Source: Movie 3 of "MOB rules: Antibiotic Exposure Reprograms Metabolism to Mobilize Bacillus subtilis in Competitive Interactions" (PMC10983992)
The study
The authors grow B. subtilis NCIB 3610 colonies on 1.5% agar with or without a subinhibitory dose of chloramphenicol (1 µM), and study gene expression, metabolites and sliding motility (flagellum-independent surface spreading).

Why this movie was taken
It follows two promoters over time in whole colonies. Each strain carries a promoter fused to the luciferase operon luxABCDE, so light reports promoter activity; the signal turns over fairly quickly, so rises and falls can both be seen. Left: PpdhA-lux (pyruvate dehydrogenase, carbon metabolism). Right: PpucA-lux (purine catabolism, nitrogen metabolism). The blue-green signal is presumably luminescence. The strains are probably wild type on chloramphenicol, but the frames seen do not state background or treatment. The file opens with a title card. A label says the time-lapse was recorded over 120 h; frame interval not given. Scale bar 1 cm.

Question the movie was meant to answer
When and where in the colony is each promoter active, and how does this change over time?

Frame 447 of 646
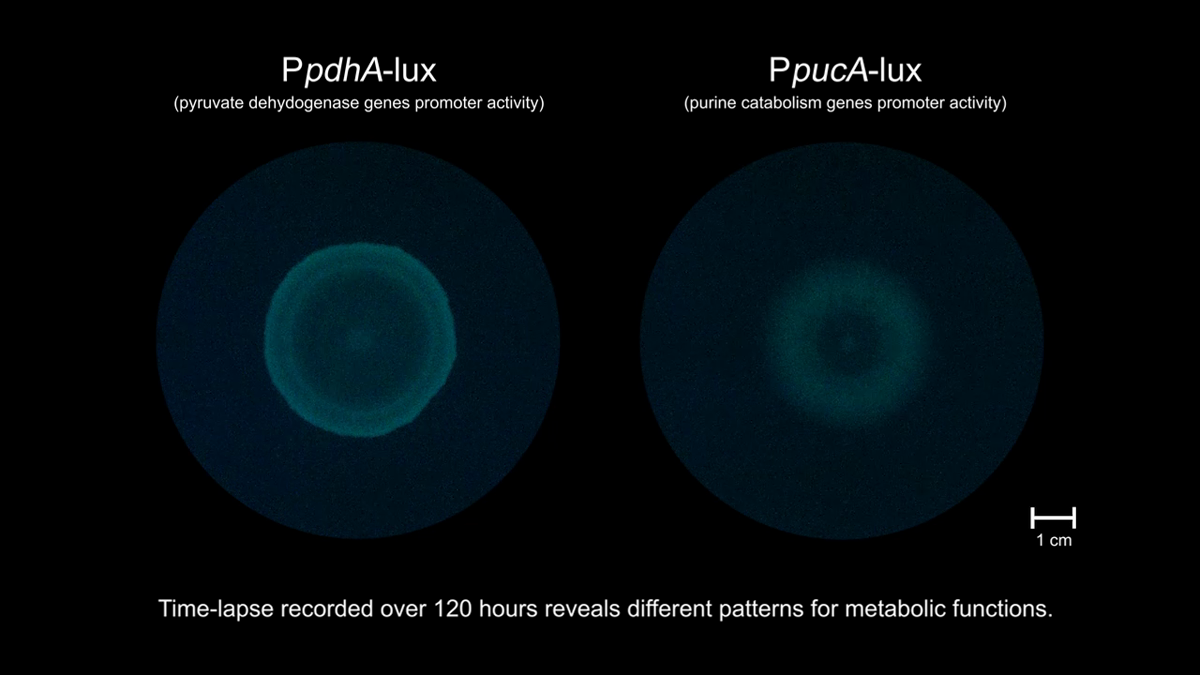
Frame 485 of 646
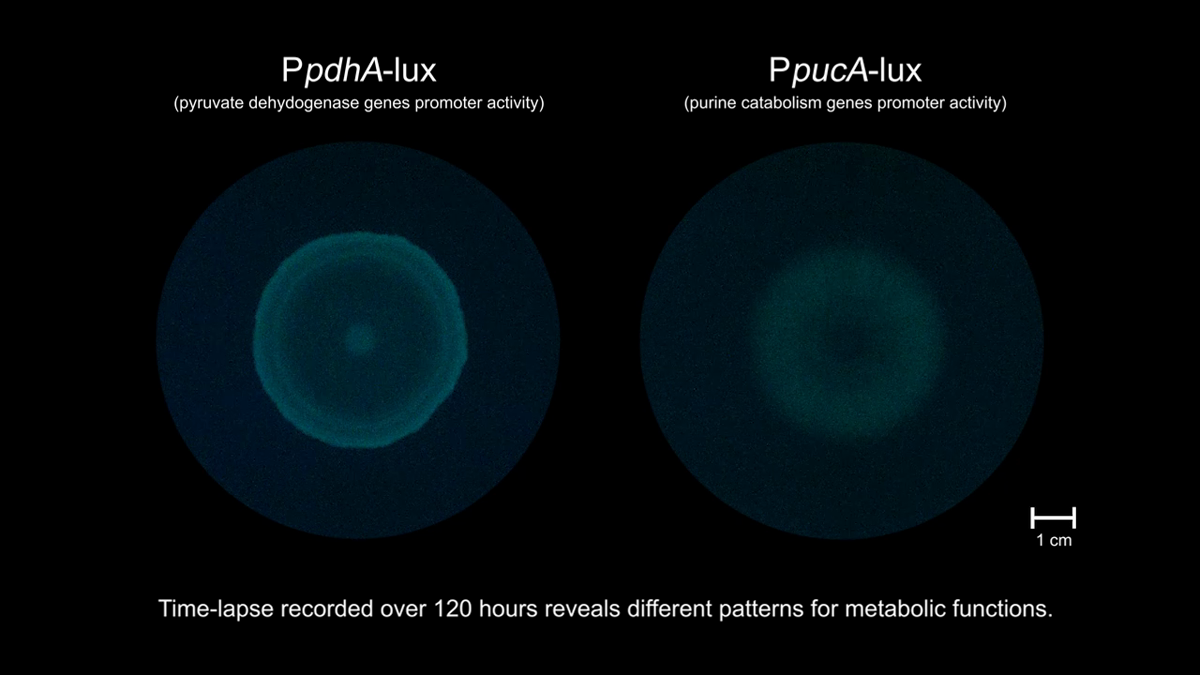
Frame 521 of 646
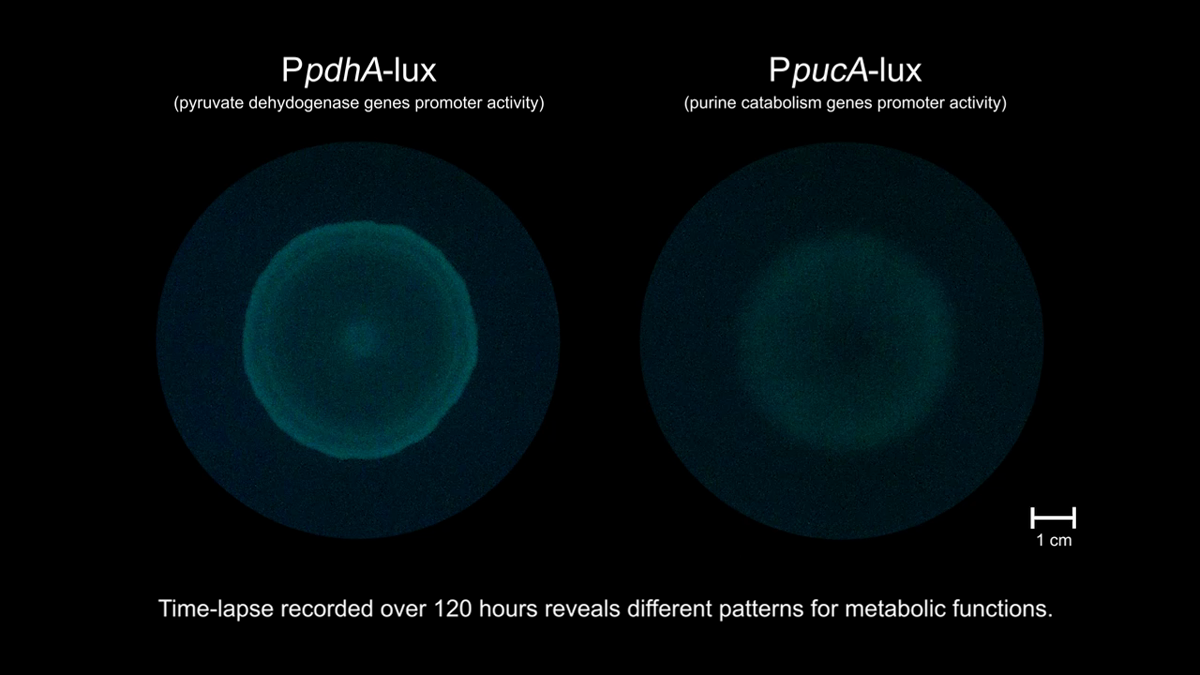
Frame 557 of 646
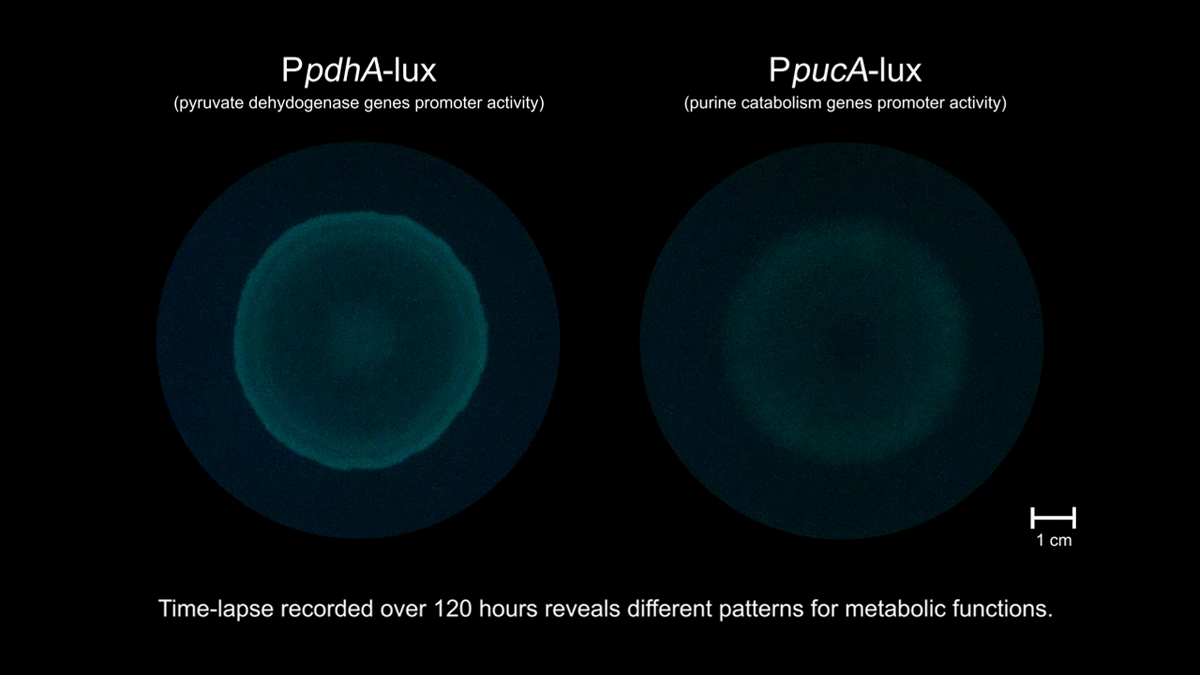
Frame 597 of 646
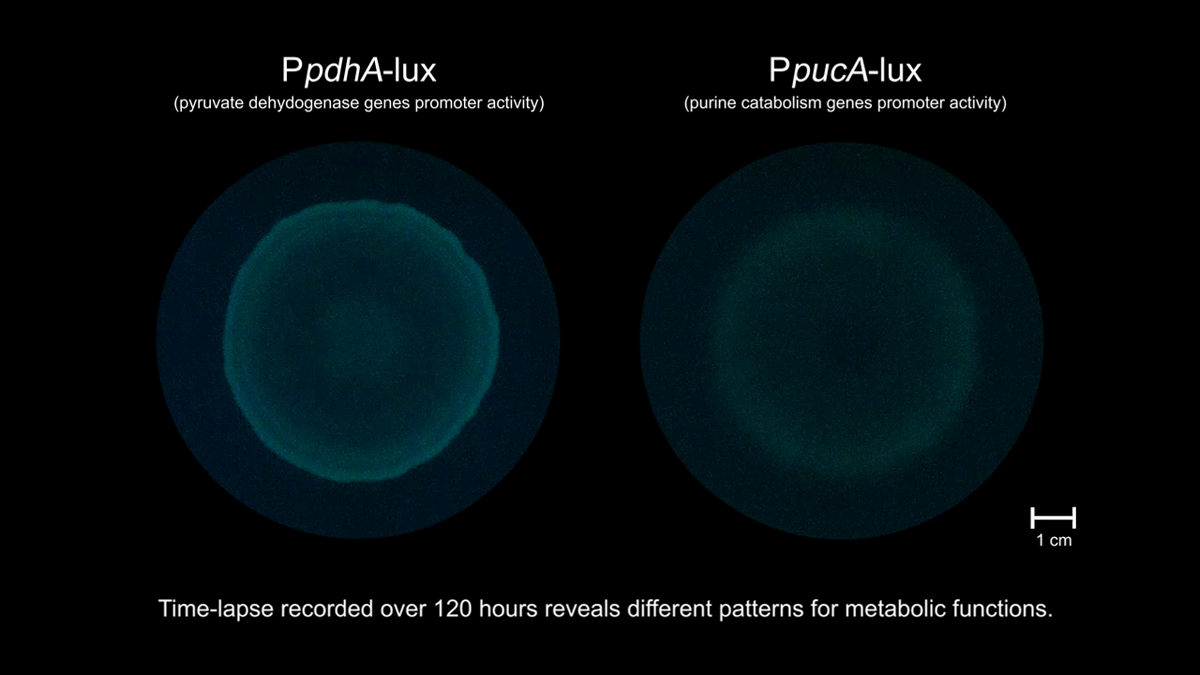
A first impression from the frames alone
A second, weak PpdhA zone spreads through the old interior, about as fast as the original front had advanced. Seen in frames: the re-lit founder patch (about 6 mm at 485) becomes a diffuse zone about 15 mm wide at 557 and nearly 20 mm at 597, while its middle fades and leaves a very faint ring by 626-645. Rough comparison from the notes: the first front crossed those radii about 330-350 frames (nominally about 65-70 h) earlier, so the delay between colonisation and re-lighting is nearly constant. Inference: two models fit. Cells may re-induce PpdhA at a fixed age (for example after starvation, lysis of neighbours or spore-related changes), or a small carbon source released at the centre may diffuse outward, which also reaches roughly a centimetre in a day in agar. Much of the apparent widening is the founders fading, and the late ring stays near 16 mm instead of continuing outward, which counts against a strict age clock.

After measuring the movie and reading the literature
Old colony centre lights up again, spreading outward
In one spreading Bacillus subtilis colony, a reporter for a central carbon-metabolism gene that had dimmed in the old middle brightens again at the founding spot, and this weak glow then moves outward to about 10-12 mm while the spot itself fades.

The cause of this feature is untested: there is one colony, no constitutive lux control, and the fairest model test I could run did not favour the age clock. The feature itself is real.

A sliding B. subtilis colony is presented in the source paper as bright for PpdhA at its rim. In the movie the old middle brightens again and the glow spreads. After dimming by frame 421 the founder patch recovers, peaking near 501. It had already dimmed and recovered once (frames 221-281), so this is the founders' second recovery. The gain then moves outward. Between about frames 543 and 593 the founders lose 12.6-14.0 counts while tissue at 8.2 mm gains 4.2 in 8 of 8 sectors. Between about frames 561 and 637 everything inside 8 mm dims, yet 10.0 mm gains 1.9 (8/8) and 11.8 mm gains 1.1 (7/8), and beyond 13 mm no sector gains. A fading centre cannot do this. The half-height radius grows from 3.0 to 11.8 mm, and the late ring moves from 6.4 to 7.5 mm, contrary to the first reader's note. The PpucA colony shows no rise over 0.9 counts after frame 500.

Each radius beyond 4 mm re-lights 296-348 frames after the original front passed. The nominal 70 h rests on the 120 h label; Fig. 8 colonies reach matching size sooner.

Why it spreads is open. A time-shifted front (rms 0.42 mm) beats square-root spread from a point (0.94 mm), but spread from a founder-sized disc fits better still (0.33 mm, three parameters) and beats the shifted front in 6 of 8 sectors. Half-rise times also rank constant delay last. Falling amplitude suits a central source; the early rises at 4-6 mm, before the fitted diffusion start, do not. I hold local age or starvation and diffusion about level. A shared step down near frames 521-545 adds timing error.

The feature is partly in print. Fig. 8A shows a central disc at 48 h on chloramphenicol, and Fig. 8B shows it in delta-codY with and without drug: 3 of 3 large colonies, as stills. The passages read do not comment on it. The nearest known result is a sporulation wave trailing the biofilm edge after a delay; swarm centres also consume pyruvate left earlier. What remains new is modest: a weak, single-colony example of a late interior wave in a carbon-metabolism reporter.

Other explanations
(a) A carbon source or signal released at the founder patch spreads outward by diffusion: about 40%, level with the age reading. For: best fit in 5 of 8 sectors, falling amplitude, start at the founders. Against: three free parameters versus one; its fitted start (frame 517) is later than the first rises at 4-6 mm (frames 489-503).
(b) Change in lux chemistry (oxygen, FMNH2, ATP) or live-cell number rather than promoter: about 15%. For: no constitutive lux strain. Against: PpucA interior only falls after frame 500, though a falling promoter could hide a modest boost.
(c) Founder fading, scatter or encoder artefact alone: below 5%. Against: 8/8 and 7/8 sectors rise at 10-12 mm while 0/8 rise inside or outside; the disc also appears in Fig. 8A.
(d) Thickness or density pattern: weak; media-2 shows a smooth tan gradient with no moving edge, but that is a different colony.

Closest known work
Nearest: PMC12919038 (passages opened): a sporulation wave in B. subtilis biofilms follows the leading edge after a time delay. Same: interior wave trailing the front. Differs: sporulation reporter, no antibiotic, not pdhA. Left as new: a weak outward late increase of a carbon-metabolism promoter in one sliding colony.
PMC10686836 (opened): in 3610 swarms the late centre raises TCA and pyruvate-uptake genes and consumes pyruvate left by earlier cells; diffusion judged not dominant there. Searching pdhA found nothing in its text.
PMC13689557 (opened): same system, lux reporters of resistance genes; central at 24 h, edge by 48 h, so no general late central lux recovery is reported in the passages read.
PMC6529636 (opened): acetoin-use genes rise late in pellicles; temporal only.
PMC10936434 (opened): acetate/acetoin and pH; no moving zone in passages read.
PMC10983992 (source): static disc in Fig. 8, not described in the passages read.

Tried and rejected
Founder fading alone: rejected by rises at 8-12 mm while the centre falls. Plate-wide drift: rises are in raw values while neighbouring radii fall. Generic lux recovery: none in PpucA. My own earlier preference for the front-shift model over diffusion: withdrawn after the disc-diffusion fit. First kymograph discarded because on-screen text displaced the centre (redone). First script ran out of memory. Bright-field counterpart: no moving boundary in media-2.

